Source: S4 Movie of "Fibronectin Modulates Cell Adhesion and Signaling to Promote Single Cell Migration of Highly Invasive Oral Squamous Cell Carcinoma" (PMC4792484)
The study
The authors compare two human oral squamous cell carcinoma lines, one classed as low invasive with high E-cadherin (Cal27) and one as highly invasive with low E-cadherin (SCC25), and test how the make-up of the extracellular matrix affects their migration, adhesion and signalling.

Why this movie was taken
It is part of the 3D migration assays and shows only the low invasive, high E-cadherin line (Cal27), as single cells embedded in gels. Three rows: collagen only, 1.2 mg/ml (top, green label); collagen + laminin, 10 µg/ml (middle, blue); collagen + fibronectin, 10 µg/ml (bottom, red). Left column: transmitted light, no fluorescent marker (labelled DIC; the methods describe phase microscopy, 10x objective). Right column: manual tracks of selected cells, in black and greys; the meaning of the shades is not given. One frame every 10 min for 24 h; printed clock 01:00 to 25:00, read as h:min, counted from plating according to the caption (the methods say imaging began 3 h after embedding). No scale bar.

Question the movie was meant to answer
How do these cells move, in speed and in path, in each of the three gels?

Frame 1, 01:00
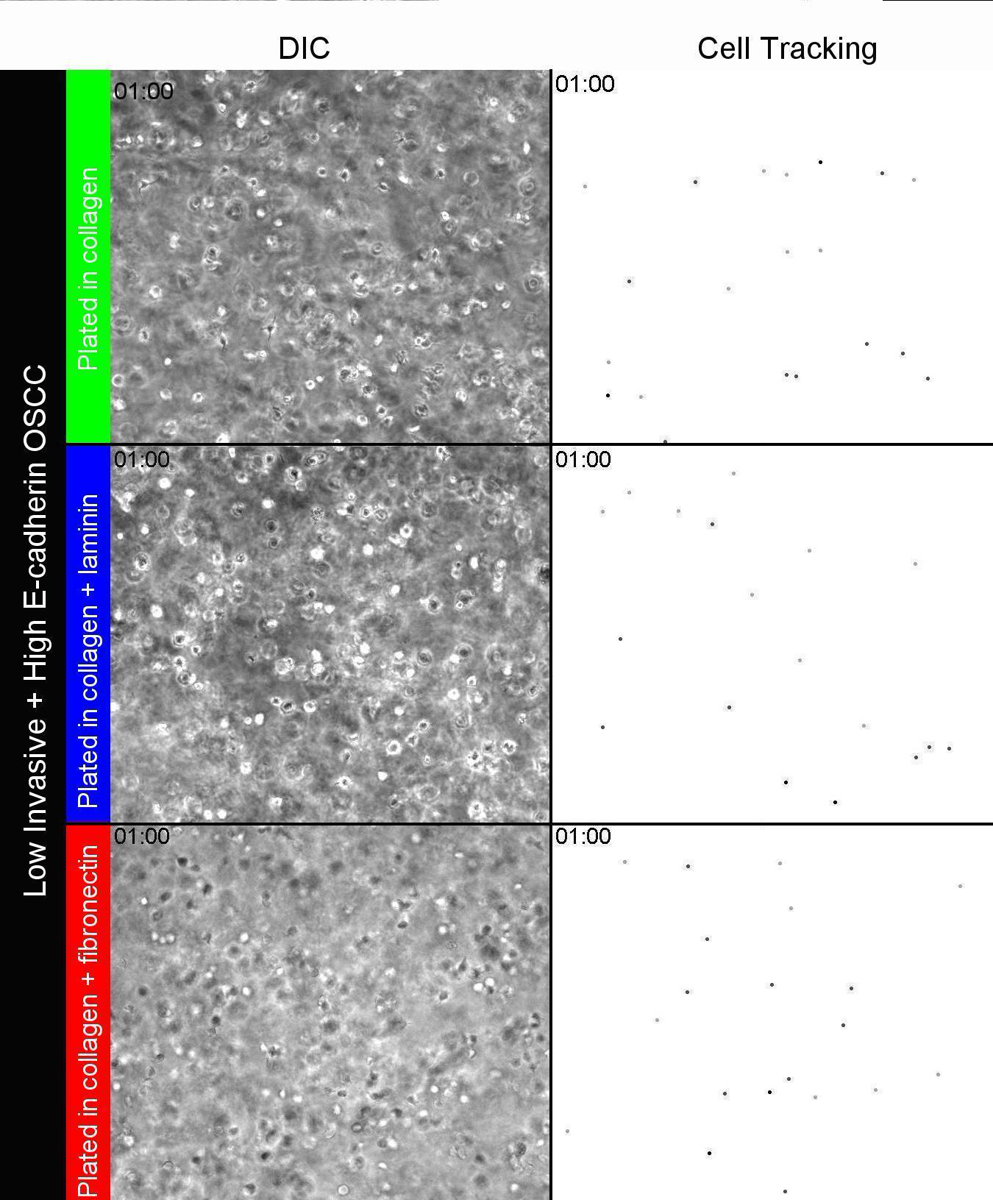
Cal27 cells are carcinoma cells from oral epithelium that keep high E-cadherin, the adhesion protein that lets neighbours hold together. Here they are dispersed as single cells in a fibrous collagen gel, so each must pull on the matrix around it to move. In other epithelial cells, integrins such as α2β1 grip collagen, α3β1 and α6β4 bind laminin, and α5β1 and αv integrins bind fibronectin; actomyosin then pulls on these attachments, and the cell squeezes through pores or digests fibres with proteases such as MT1-MMP. In culture, Cal27 adhesion complexes are dominated by α6β4 (PMC8716755). Adding laminin or fibronectin to the same collagen therefore tests whether extra ligands change how fast and how straight the cells go, probably through different integrin signalling.

Most cells in all three gels are still rounded, as expected soon after embedding. A few are not: in collagen, at least two in-focus cells hold thin, straight processes, one longer than its own cell body, so some cells have already gripped fibres. A few cells in fibronectin are also pointed. Most cells lie singly at different depths, which is why some are sharp and others blurred or ringed; a few touch in pairs or small groups. The darker cells in fibronectin probably reflect focus rather than physiology. Each track is only a starting point, so the frame says nothing yet about motility.

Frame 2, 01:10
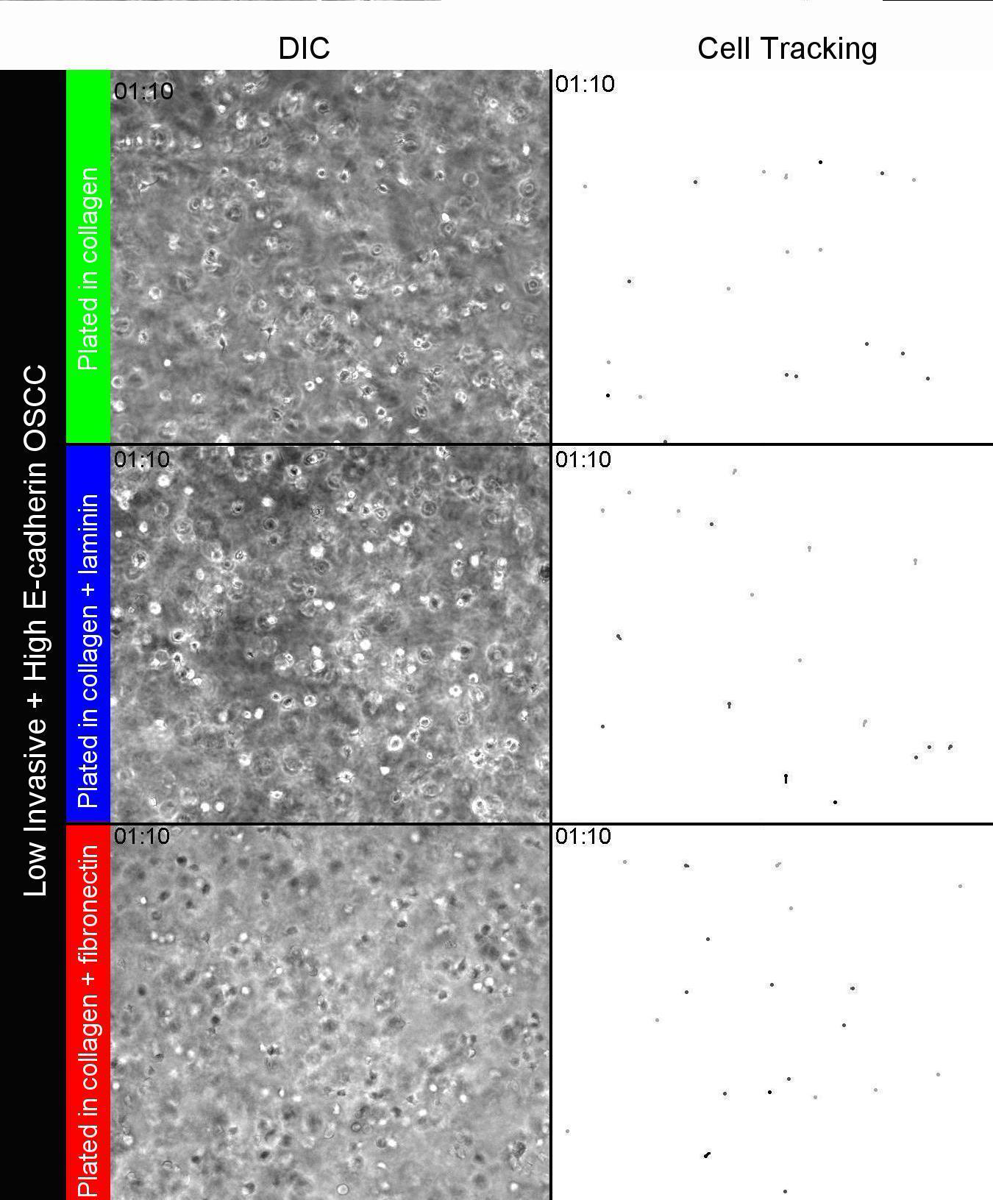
In the laminin gel, the matrix itself is probably deforming and carrying the cells with it. Rounded neighbours, tracked and untracked, shift smoothly together without clear changes in shape, whereas cells crawling independently would scatter. The shift is about three to four times larger in the lower part of the field than at the upper corner, reaching roughly a third of a cell diameter. Along one axis the cells draw closer together, while across it they spread slightly apart, so the gel is being squeezed one way and widened the other, beyond any uniform stage drift. The network may still be settling or relaxing after setting; so few cells are spread that their traction is a weaker explanation. These first short laminin tracks therefore should not be read as faster migration.

In collagen and fibronectin the whole field moves as one rigid sheet by about a tenth of a cell diameter, which fits the stage rather than the cells. Two tracked fibronectin cells take a small step, partly explained by that common shift, so one interval gives no evidence of crawling.

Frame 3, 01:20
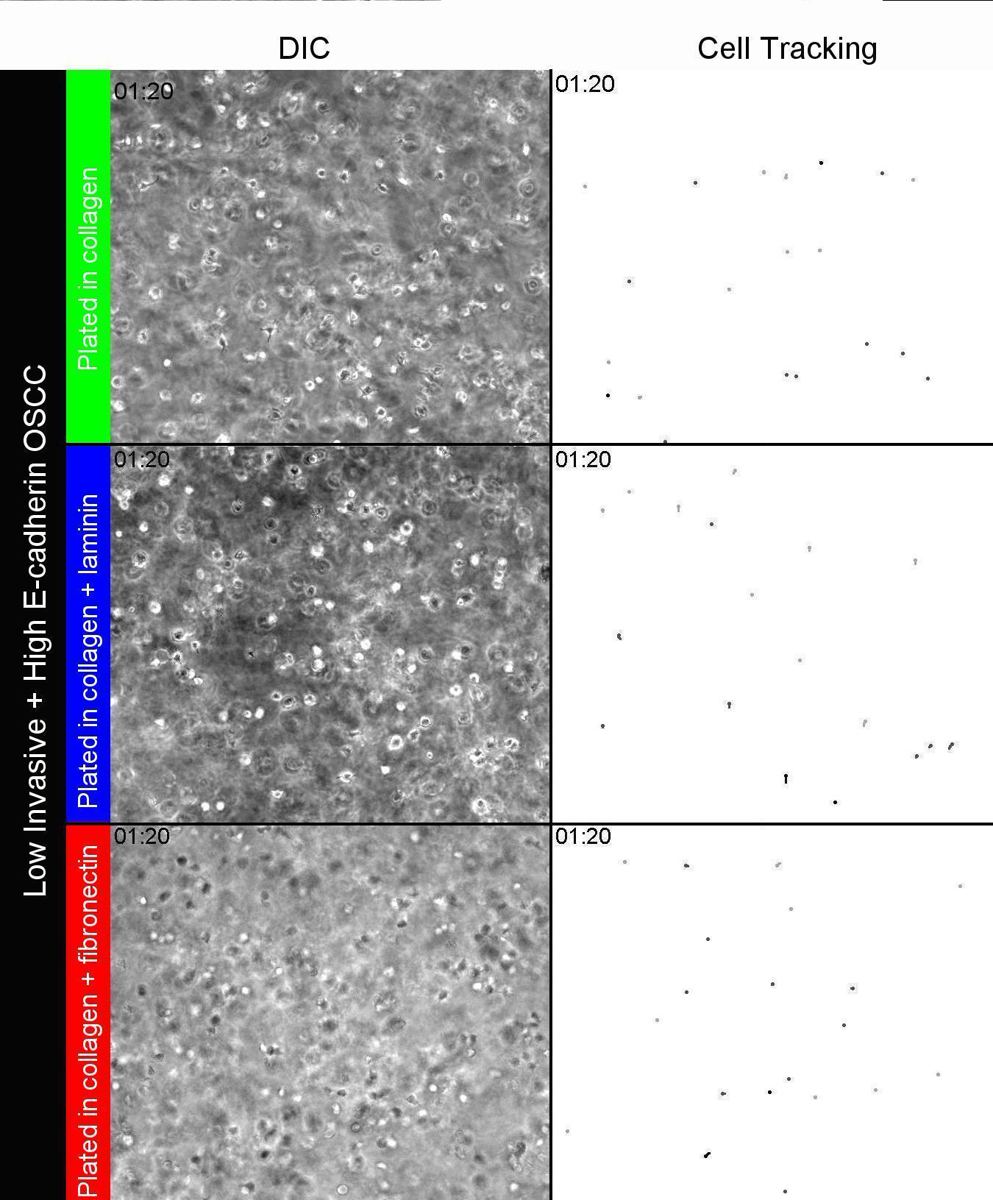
The laminin gel has largely stopped deforming. Rounded cells across the field keep nearly the same spacing as ten minutes ago, and what movement remains is a small uniform shift of the whole field, far less than before. A displacement that subsides together across the field fits a brief settling of the matrix better than sustained crawling, although a stage disturbance could have contributed. A few laminin tracks lengthen slightly; with so little movement of the surrounding cells, these steps are the remaining common shift or imprecision in manual tracking.

Cells in collagen hold their positions, and the few with thin processes still keep them stretched into the gel without the cell body following. In fibronectin, the cells that stepped earlier add no clear new displacement, weakening the idea that they had begun persistent migration. Most cells in all three gels remain rounded, so they have probably not yet built the polarised protrusions and strong integrin attachments needed for traction. No matrix-dependent difference in motility is established yet.

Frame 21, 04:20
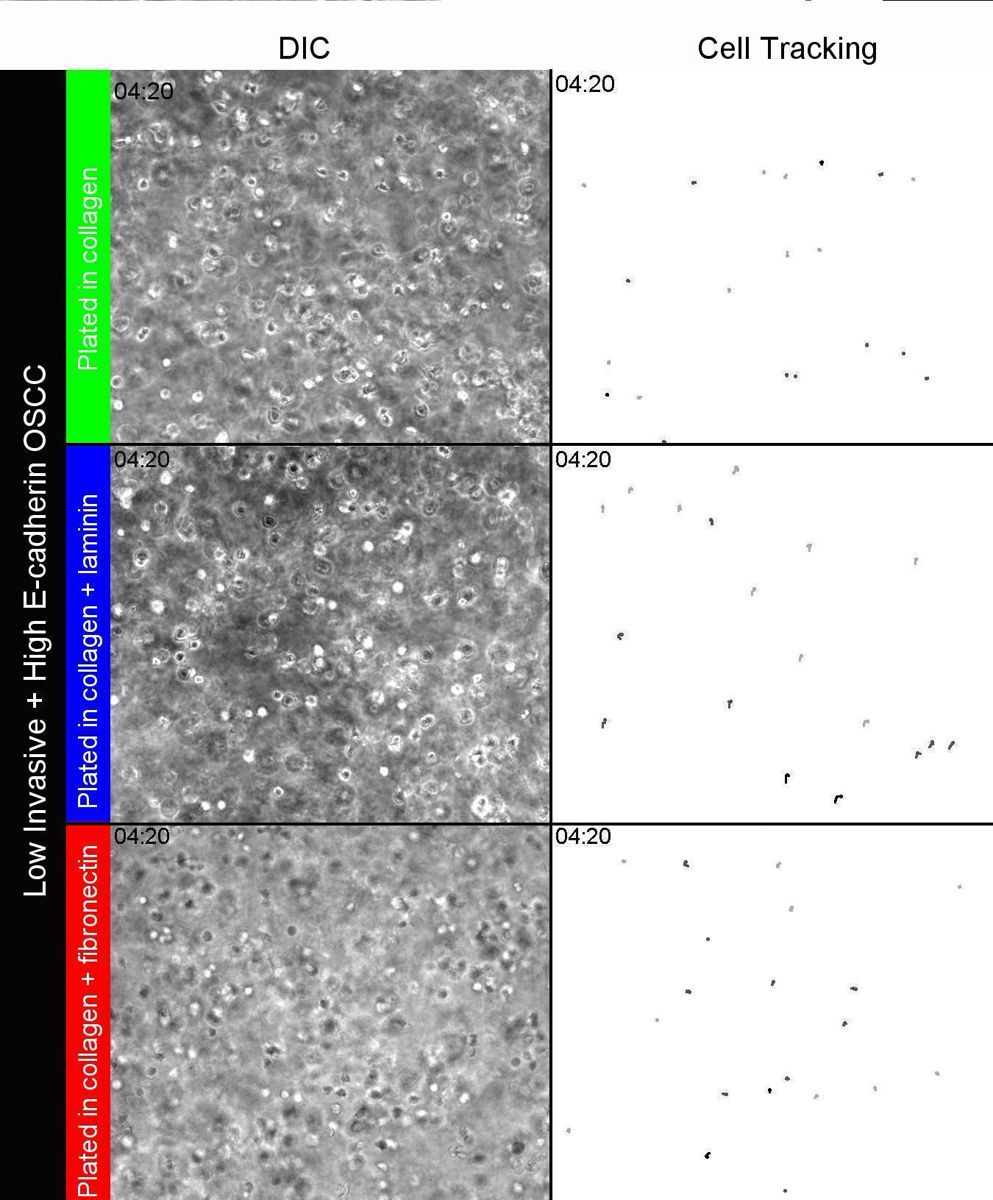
Cal27 cells in collagen give up the few processes they had. The cell with the longest process draws it in by about 03:00 and becomes round in place, and another shortens its thin arms to short points. Retraction without the body being pulled forward means their grip on the fibres was not turned into travel. Another collagen cell rounds up by 02:20, elongates and becomes two touching dark-centred bodies at 03:00, which look like daughter cells. At least some cells are therefore viable and cycling. A bright, out-of-focus body in fibronectin also becomes a pair, a possible second division.

Cells otherwise stay where they were, and collagen tracks grow by much less than a cell diameter. The laminin field shifts a little more, mostly before about 02:20, and by nearly the same amount everywhere, which adds short segments that bend the same way. A uniform shift fits the stage or the whole gel moving better than independent crawling.

In fibronectin, a few cells make small steps in less uniform directions, close to tracking error. Integrin engagement may be developing, yet added ligand has not visibly triggered persistent migration. Since most cells lie singly, E-cadherin contacts alone are unlikely to explain their immobility.

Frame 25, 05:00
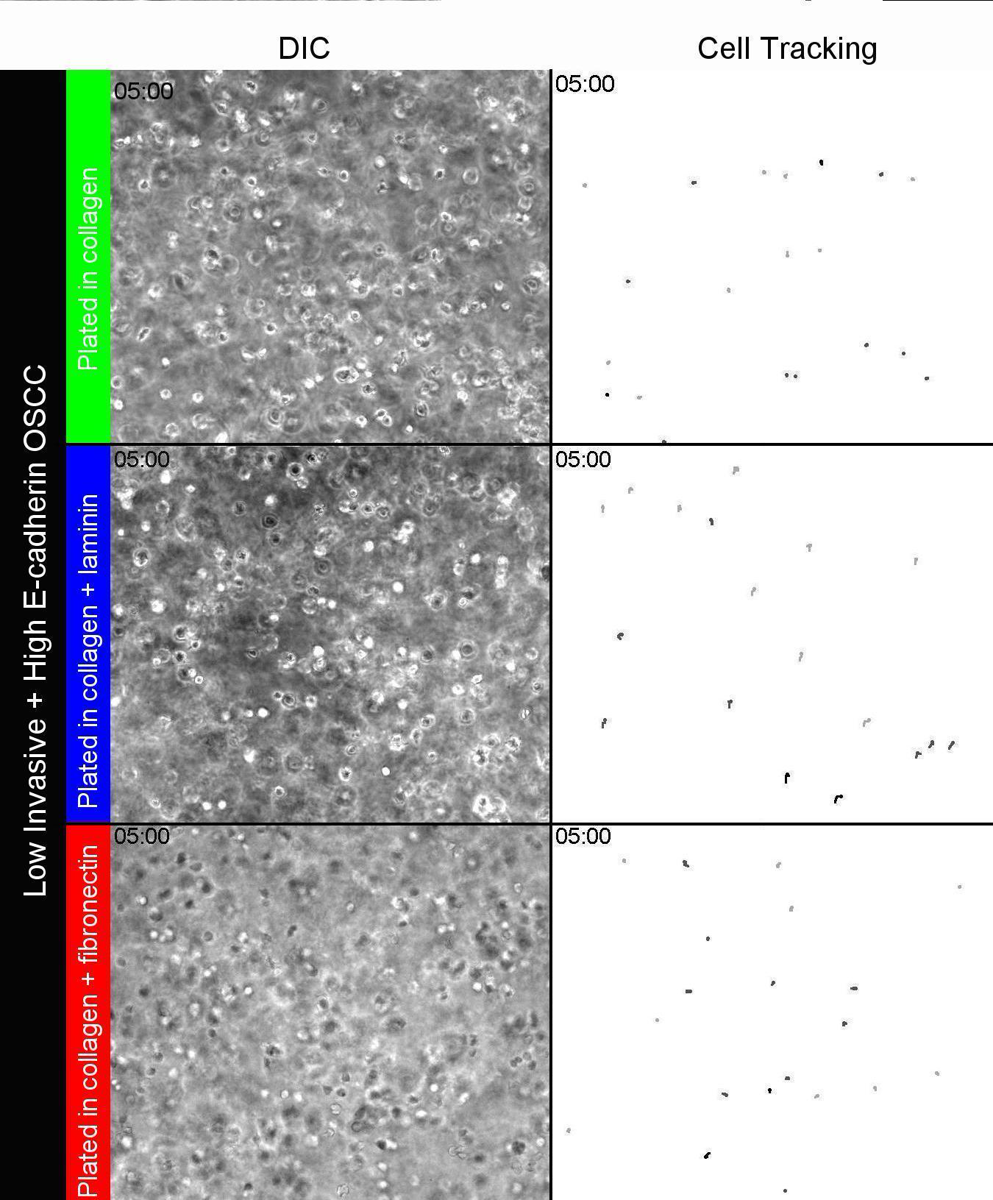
Cal27 cells make almost no net progress in any of the three gels over these forty minutes. Most remain rounded at the same spacing from their neighbours, without a clear leading protrusion, so any pulling on the matrix is still too weak, too balanced between sides or too confined to move the cell body.

The laminin gel is now nearly still: its cells hold position together and the bent tracks from earlier barely lengthen. This supports the view that those tracks mainly record an early matrix or stage shift, since persistently crawling cells should have kept adding path.

In fibronectin, a few cells shift by a small fraction of their diameter, which could be probing or tracking error. Integrins may already be bound to the added ligands, but attachment alone does not make a cell polarise. Slow spreading or matrix remodelling could still precede movement, so this pause does not show that the cells are incapable of migrating.

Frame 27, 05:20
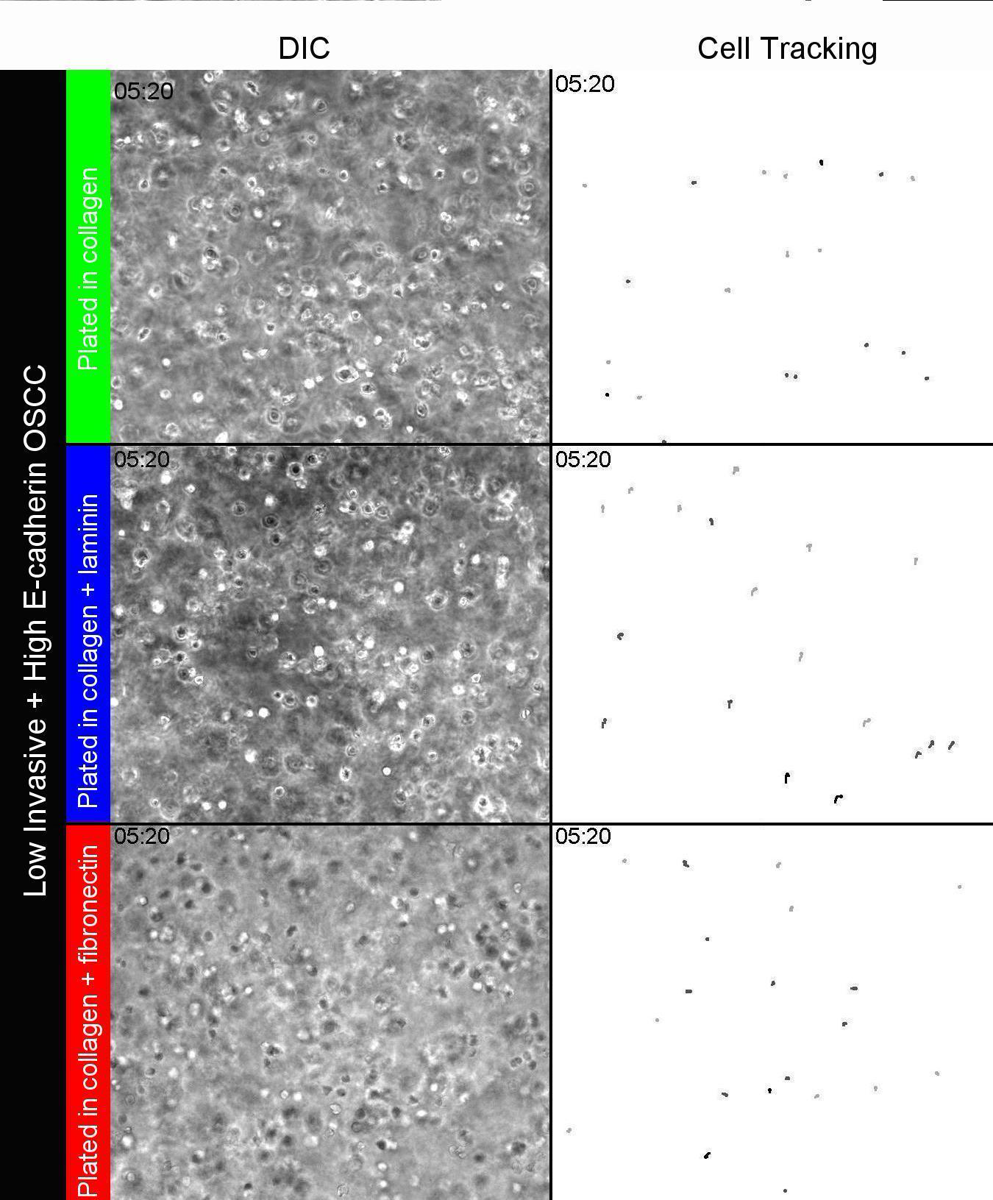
Cal27 cells do not visibly change over these twenty minutes in any of the three gels. They keep their rounded outlines and their spacing from neighbours, and the tracks grow by about a tenth of a cell diameter at most, in a few scattered cells such as one in collagen. Steps that small are within tracking error, so they do not show crawling.

The laminin gel remains still, so both the matrix and the cells within it are now mechanically quiet. The longer laminin tracks still mostly record the earlier shift, not a migratory response to laminin. The cells may still be binding ligand or building cortical tension, which unlabelled imaging cannot show, but they have not turned this into a front and rear. More than four hours into the recording, neither laminin nor fibronectin has visibly started sustained migration.

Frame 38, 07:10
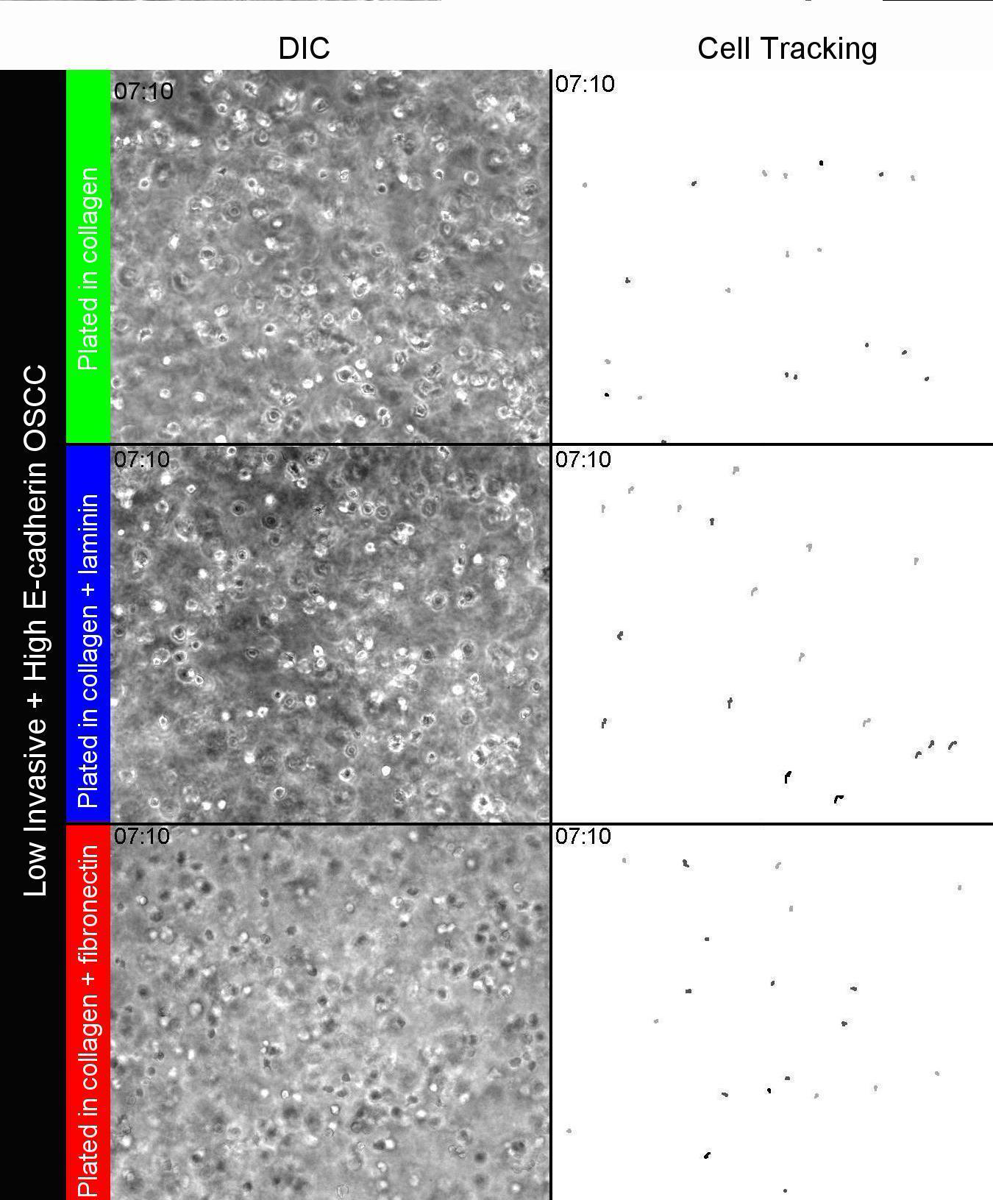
Cal27 cells remain almost completely in place in all three gels for nearly two more hours. Most still look rounded and keep the same neighbours, and tracks lengthen by only a small fraction of a cell diameter, with no sustained direction. In laminin, several in-focus cells have rough outlines with short thin spikes, clearest on a cell beside the group near one edge. These look more like fine protrusions than smooth blebs, so the cells are probably probing nearby fibres without moving off.

In fibronectin, a cluster of small bright bodies that had been separately visible packs into one lumpy body. Cells that already touch may be tightening their contacts, which would suit high E-cadherin, although overlap in depth could look similar.

The laminin gel stays mechanically quiet, so its longer tracks are still mostly a record of the early shift. Six hours into the recording, slow recovery from embedding is becoming a less complete explanation for the immobility. The cells probably lack a stable front and rear, or cannot open the surrounding network enough to pass; the movie cannot separate weak integrin signalling from low protease activity. Neither added ligand has yet visibly overcome that limit.

